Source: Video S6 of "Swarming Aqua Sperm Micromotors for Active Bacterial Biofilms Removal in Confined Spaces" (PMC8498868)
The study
The authors collect sperm from the testes of North African catfish (Clarias gariepinus), switch on their swimming by adding water, and test how they interact with bacterial biofilms of P. aeruginosa, S. aureus and E. faecalis.

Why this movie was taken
It is the tubing experiment. Silicone tubing, a model for medical and laboratory tubing, was pre-colonised with biofilm for 24 h. In the described protocol, 50 µl of sperm suspension is placed in a 0.5 cm long tube (inside diameter 4.8 mm), 500 µl of water is added, and treatment lasts 1 min. Which bacterial species is shown is not stated. Single view, transmitted light on an inverted microscope, no fluorescent marker described; the tan and bluish areas are not labelled. The cartoon at left (tube, sperm, bacteria) is a drawing, not data. Scale bar 100 µm; the methods list a 100X objective, which seems not to fit this wide field. No clock is visible in the frames supplied; frame interval unknown.

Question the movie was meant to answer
What happens inside a biofilm-colonised tube when catfish sperm and water are added?

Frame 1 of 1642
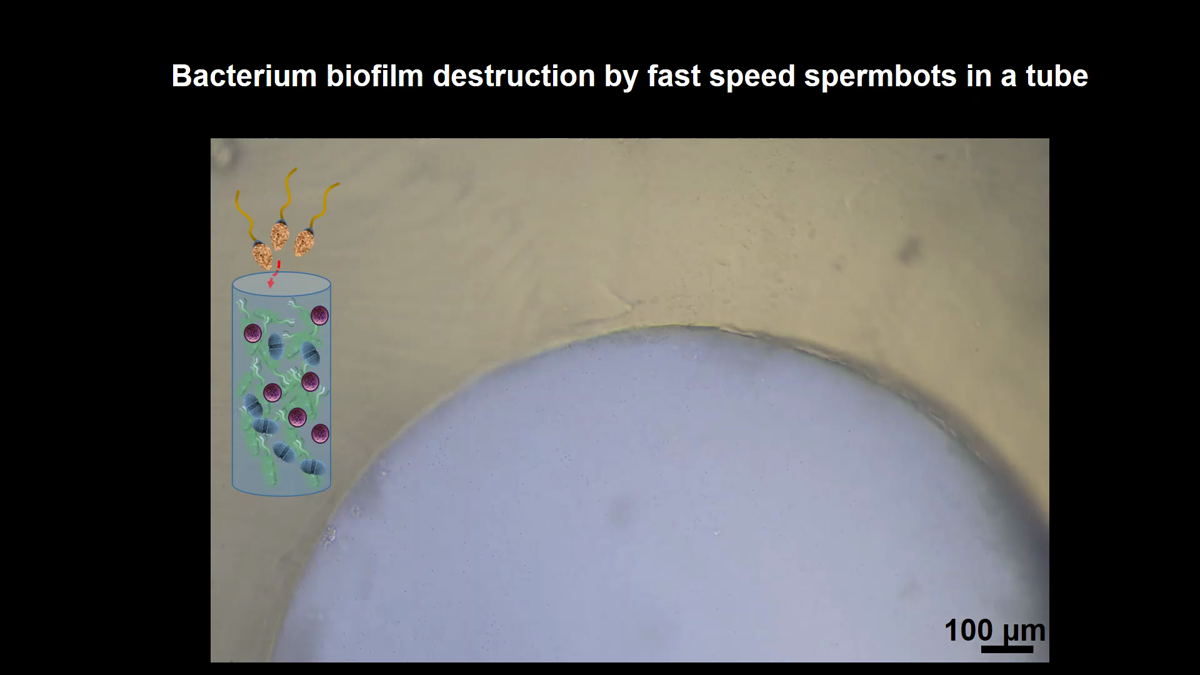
A biofilm on silicone is a community of bacteria anchored in a matrix they secrete, mainly polysaccharides, proteins and extracellular DNA. The matrix holds the cells to the surface and to one another, and it slows antibiotic action. The other partner is catfish sperm. In freshwater fish such as this, sperm stay quiescent in the testis until the drop in osmolality on meeting water starts dynein-driven flagellar beating, which typically lasts only a minute or so before ATP and osmotic integrity fail. The experiment asks whether many beating flagella, with the local flows they create, can shear or break up attached biofilm.

At this point the system looks quiet. The smooth, pale area is probably the fluid-filled lumen seen end-on, and the surrounding tan region the silicone wall, though at the printed scale the arc implies a bore of roughly 1.6 mm, not 4.8 mm. A thin, ragged layer and small clumps follow the inner edge, where biofilm would be expected, but cut silicone could look similar. The lumen holds only scattered specks and no dense sperm cloud. Single sperm heads, a few micrometres across, would barely resolve here, so this frame cannot show whether sperm have been added or are swimming.

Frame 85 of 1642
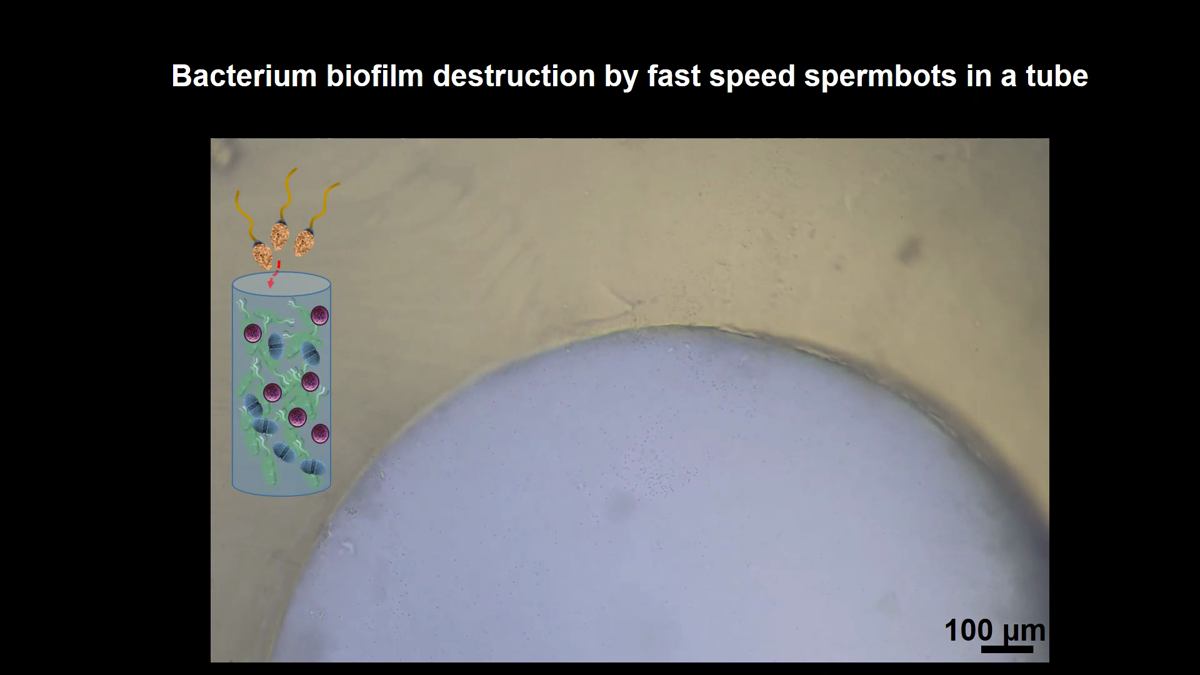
Small particles, probably catfish sperm, now come into view in the open lumen, and a slow current is already carrying them. A loose cloud of dark specks emerges in place well away from the wall within about the first 30 frames, grows to about 150 µm across and later gains a sparser trail toward the wall. It is not seen crossing the rim, so it more likely rose from another depth of the tube. Each speck is a few micrometres wide, which fits a sperm head; small bacterial clumps remain possible. Many specks can be followed for a second or more, and they move inward together at about 20 µm/s if playback is near video rate. That is carriage by fluid, not swimming in separate directions. Specks over the tan face were there from the start, so they are not part of this arrival.

The attached lining is essentially unchanged. Beside the left wall, a granular clump stays against the wall but loses sharpness, while a separate pale body about 50 µm farther into the lumen brightens in place. It is probably coming into focus, so nothing is seen to break away.

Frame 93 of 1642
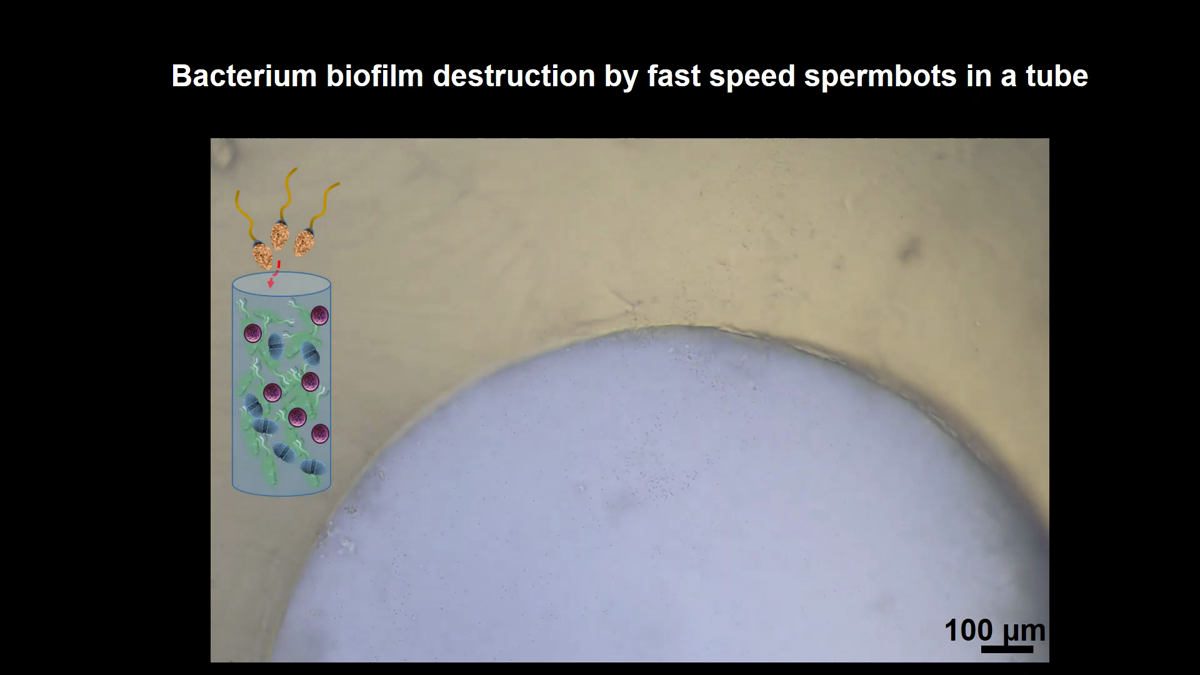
The system did not visibly change over these few frames, apart from a continued slow drift. The probable sperm remain a loose cloud in the open lumen, with a sparse trail toward the wall. The specks largely keep their arrangement and move inward together by about 6 µm, or 20 µm/s if playback is near video rate, although the picture brightens during the interval. Activated fish sperm commonly swim at around 100 µm/s, which would give scattered steps of nearly 30 µm in this time. Most specks here are therefore carried by fluid, whether they are immotile or spent sperm or something else; a few swimmers could still go unnoticed.

The attached material holds its place. The pale body off the left wall stays put, and a small aggregate beside it looks crisper but was already there, so it is not newly detached bacteria. Nothing here shows the matrix failing.

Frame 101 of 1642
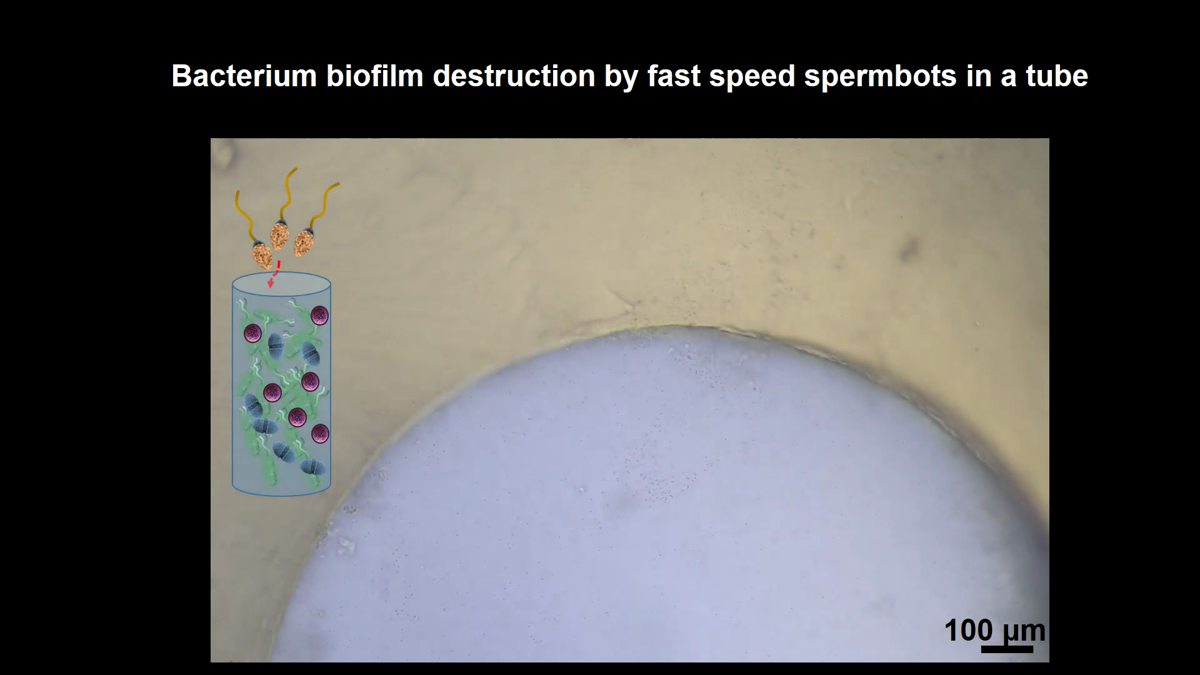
The system did not visibly change in this short interval beyond the same slow drift. The probable sperm still form a loose cloud of about the same size, joined toward the wall by the same sparse trail, and no dense group has reached the attached layer. The specks move together by about 5 µm inward, close to 20 µm/s if playback is near video rate, so the current is weak but steady. Cells swimming in random directions could leave the cloud's centre moving like this, but they would scramble its pattern, and most of the pattern survives. Passive carriage therefore fits these specks better than flagellar propulsion. Some look paler as picture brightness changes, so this says nothing about cell state.

The bacterial material, if that is what lines the wall, also stays attached. The clumps near the left wall keep their positions and shed no fragments, so there is still no sign of the matrix yielding.

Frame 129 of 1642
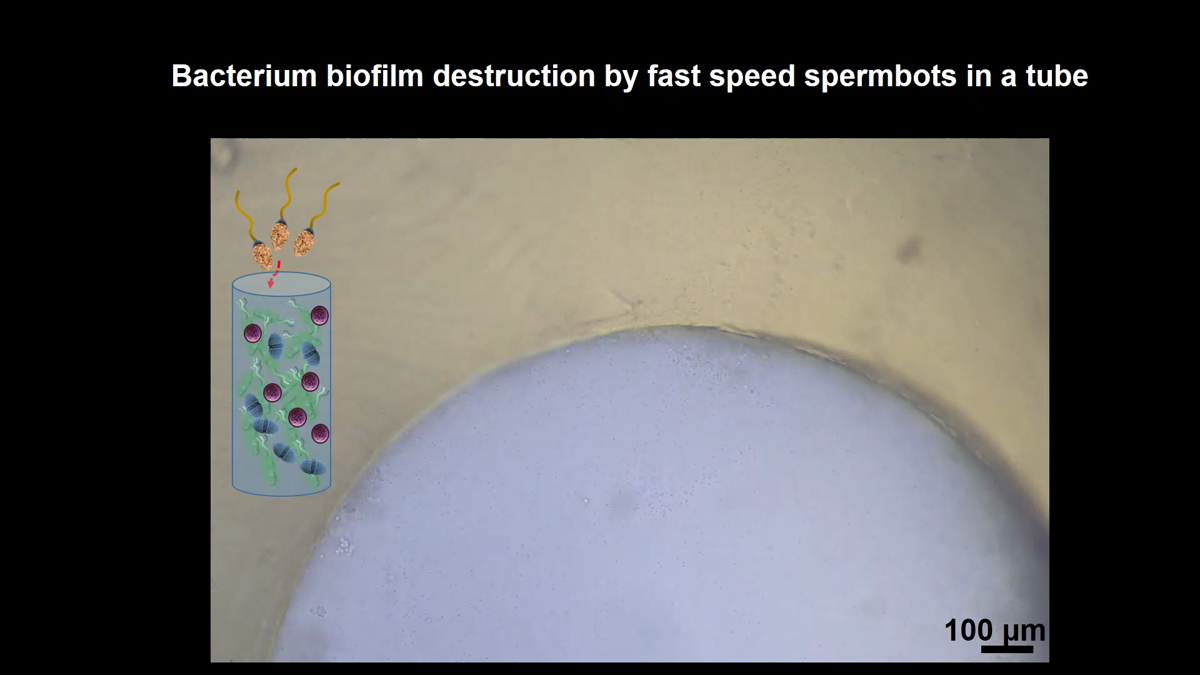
The probable sperm cloud is thinning, and fluid is slowly carrying material through the lumen. Specks have become sparse in the part of the cloud nearer the wall, leaving a flatter streak deeper in the lumen. A small pale clump beside the cloud moves steadily about 20 µm away from the wall's arch, while the wall stays fixed. A clump has no flagellum to propel it, so this is probably a weak current, about 20 µm/s if playback is near video rate. The streak shifts by a similar amount in the same direction, so passive carriage explains most of its movement. The lost specks may have dispersed, swum away or left the focal plane; flagellar beating remains unproven.

Specks just inside the wall persist, and the clumps near the left wall shift by only a few micrometres and look crisper. The moving clump was already free, so it does not show biofilm detaching, and the wall-bound material still holds.

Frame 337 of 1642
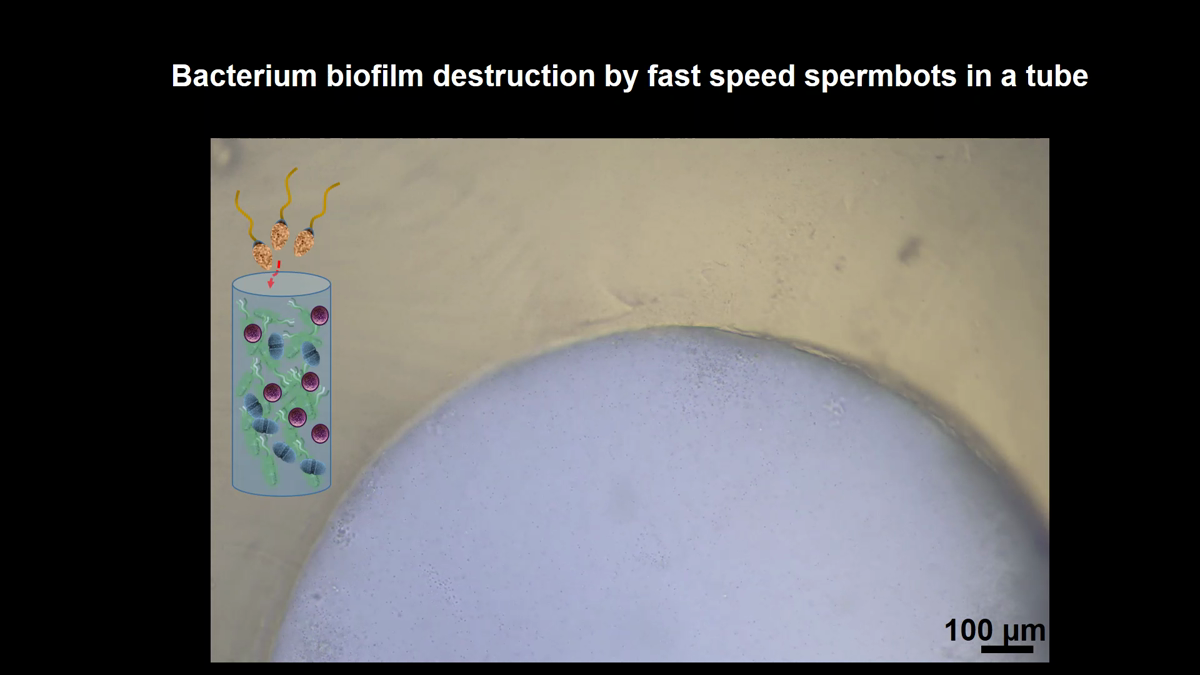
Specks, probably sperm with some bacterial clumps, are collecting just inside the top of the arch while the earlier mid-lumen cloud drifts inward and fades. The sparse specks there thicken gradually into a granular patch about 100 µm wide, and another granular mass gathers low along the left wall. Fluid near the crest moves only a few micrometres per second at video rate, against about 20 µm/s in mid-lumen, so slow clearance beside the wall can explain why the patch lasts. Swimming sperm are known to gather at surfaces, but these specks show no sign of it. Settling or loosened biofilm could contribute.

Beside the patch, a pale clump about 40 µm across emerges late, faint at first and then crisper, without visibly crossing from the wall. The pale clump by the left wall also sharpens and then turns into dark granules while staying near its place. Bodies in both places probably pass through the focal plane, which hints that the current runs partly along the tube. Shade beside the right-hand wall also deepens slightly, probably from dense material out of focus. The ragged lining persists, so biofilm breakup is possible but not shown.

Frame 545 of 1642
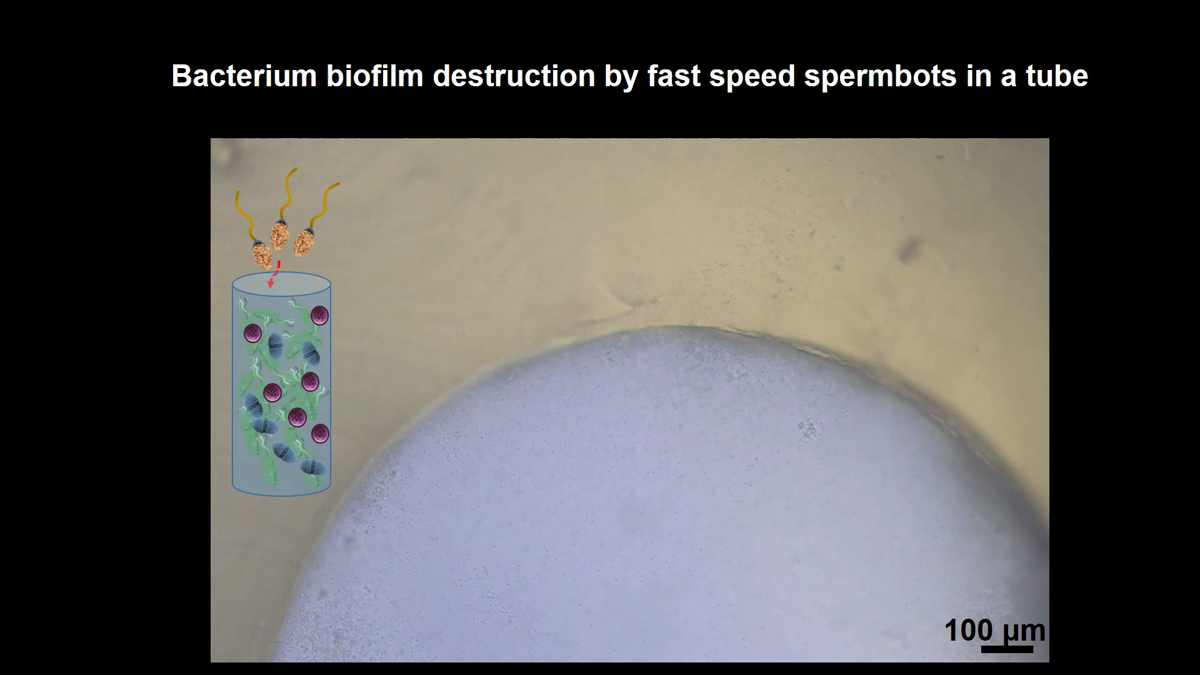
Slow flow is carrying free material inward while the particle patch under the arch loosens. The clump beside that patch travels steadily about 65 µm inward and to one side, roughly 9 µm/s if playback is near video rate. That confirms it is free, while its lasting size of about 40 µm suggests cells held together by matrix or agglutination. Its granules turn from pale to dark, most likely as it passes through focus, and its origin remains unseen.

The patch loses its dense specks, leaving sparser, paler granules, which weakens any idea of lasting trapping. Meanwhile specks multiply along the left wall, from its lower part up the shoulder, and drift slowly inward together. They could be arriving sperm or bacteria worked free of the wall; the movie does not separate these. The smooth shade beside the right-hand wall keeps deepening, reaching about 80 µm into the lumen. With the wall and focus steady, it probably marks dense material at another depth. The ragged lining beside the drifting clump keeps its outline, so local detachment is possible but wholesale biofilm failure is not evident.

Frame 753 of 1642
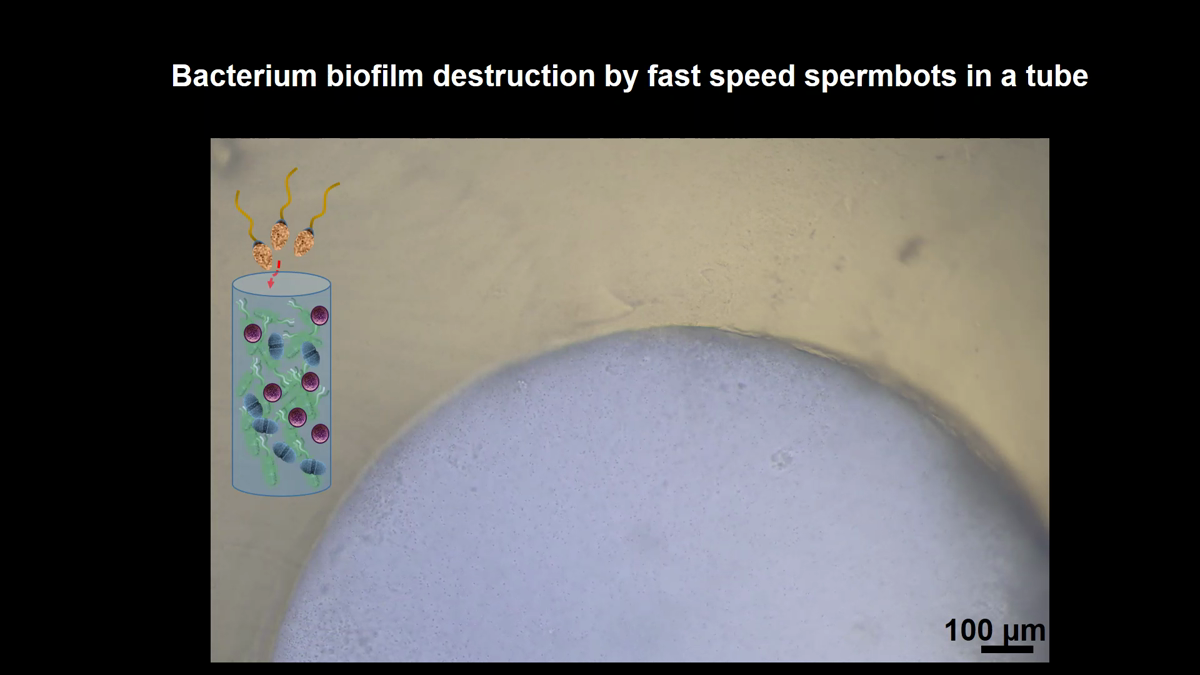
Slow flow is still carrying the free clump inward from the wall, another 75 µm or so at an even pace, roughly 11 µm/s if playback is near video rate. Such steady travel fits passive transport better than erratic pushing by attached, beating sperm. The clump stays about 40 µm across, so matrix or agglutination probably still binds it; its rounder, paler look could be tumbling or loss of focus.

Two smaller bodies nearer the wall drift the same way at only about 3 µm/s. Their lag fits slower flow near a surface, though a different depth would also explain it. Fine dark specks, probably sperm or small bacterial clusters, become commoner along the inner wall.

Beside the right-hand wall, the soft shade has thickened into an obvious dark layer reaching about 90 µm into the lumen, against about 50 µm at the start. Dense suspended sperm and bacteria out of focus, or biofilm swelling away from the wall, could cast it. It builds too gradually to look like a sudden tear. The ragged lining keeps its outline and no fragment visibly leaves it, so biofilm breakup remains unproven.

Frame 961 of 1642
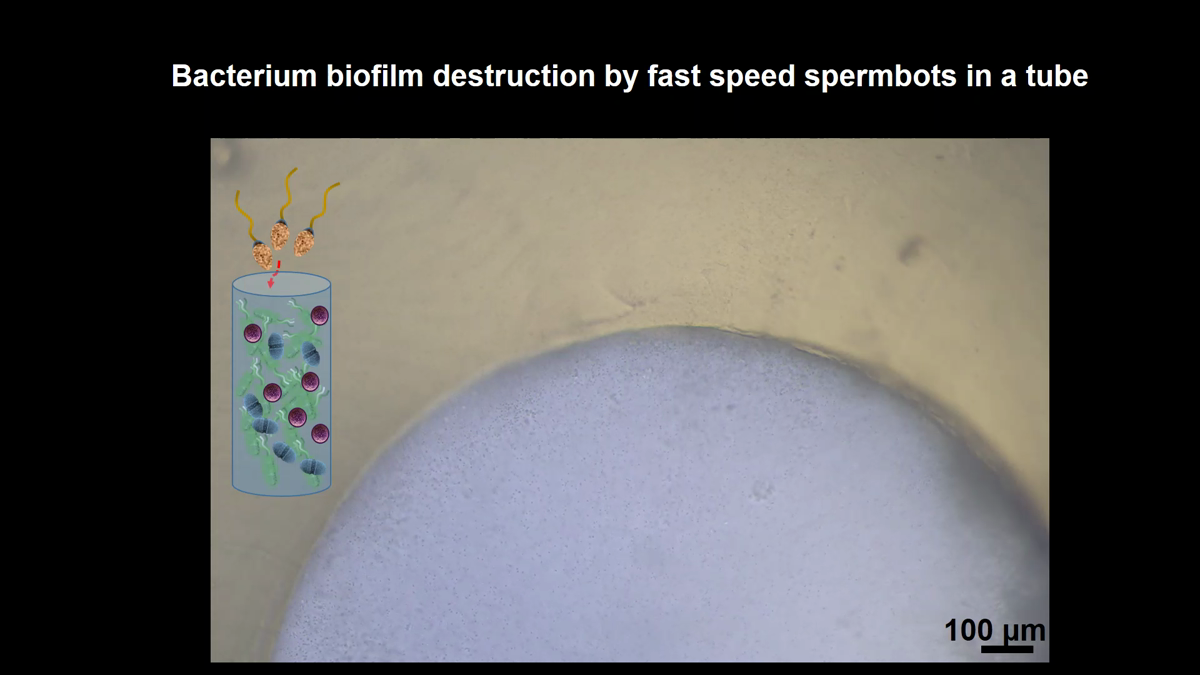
Slow flow is drawing material away from the wall on every visible side. The free clump moves inward by another 70 µm or so, about 10 µm/s if playback is near video rate, on a nearly straight slanting path. Fine specks move with it: those beneath the crest, on both shoulders and along the left wall all drift toward the middle of the bore at several micrometres per second. This converging flow needs fluid to arrive beside the wall and leave along the tube's axis, so a slow circulation is likely. The two smaller bodies behind the clump move about 40 µm, lagging as expected nearer a surface or at another depth. The clump stays about 40 µm across, so matrix or agglutination is holding against this gentle shear.

Fine granules become denser along the inner wall, from the left side across beneath the arch. Continued arrival of sperm or bacteria loosened from the biofilm could supply them. The dark layer beside the right-hand wall continues to thicken, to nearly 100 µm. The ragged lining keeps its outline, and because most specks share one drift, flagellar propulsion is not evident.

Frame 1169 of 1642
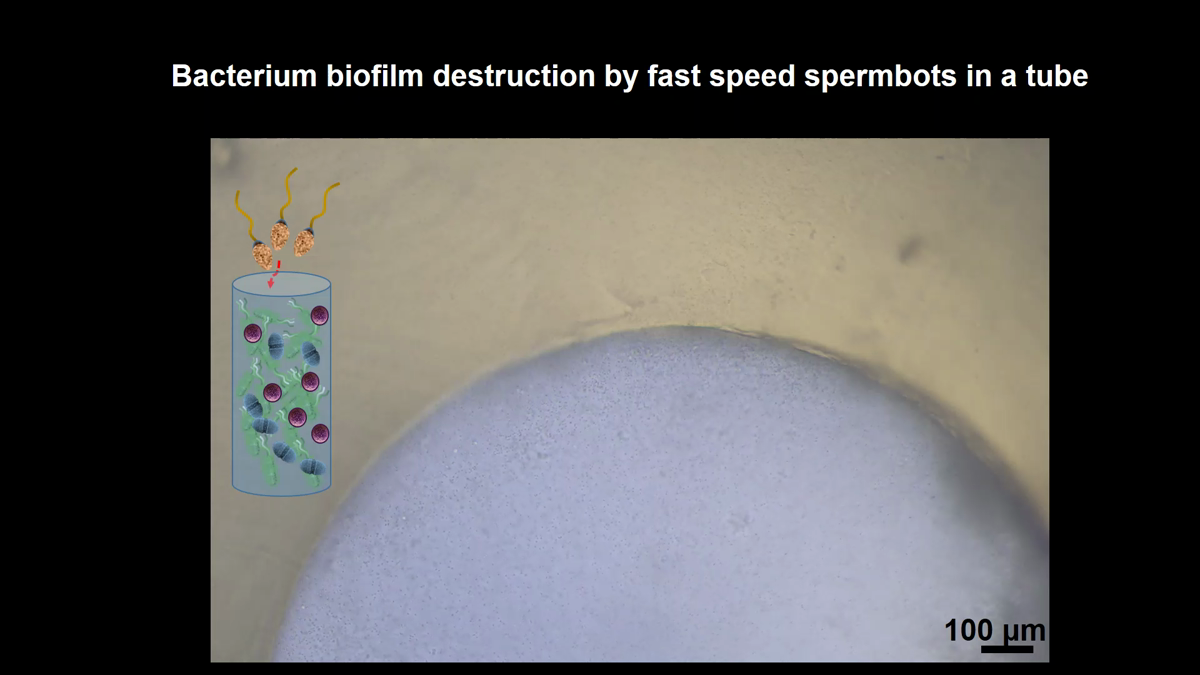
Fine granular material, probably sperm mixed with bacteria, is building up just inside the arch, while slow flow draws it and larger bodies toward the middle of the lumen. The granules thicken gradually into a broader band under the crest, partly refilling the area that had thinned earlier. Continued sperm arrival, recirculating flow or loosened biofilm could each supply it.

The free clump travels another 70 µm at an even pace, again about 10 µm/s if playback is near video rate, and holds together at about 40 µm across. Its slanting path is nearly straight, and the fine specks move inward around it from all visible sides, so the whole fluid layer is converging. Specks in mid-lumen move at about 10-13 µm/s and those near the wall more slowly. The two smaller bodies behind the clump fade, probably leaving the focal plane. A dark speck beside the shaded wall creeps inward at about 5 µm/s.

The dark layer along that wall is now about 100 µm thick and has a sharper inner margin, so dense material is still collecting there. The ragged lining keeps its outline; neither biofilm detachment nor fast swimming is visible.

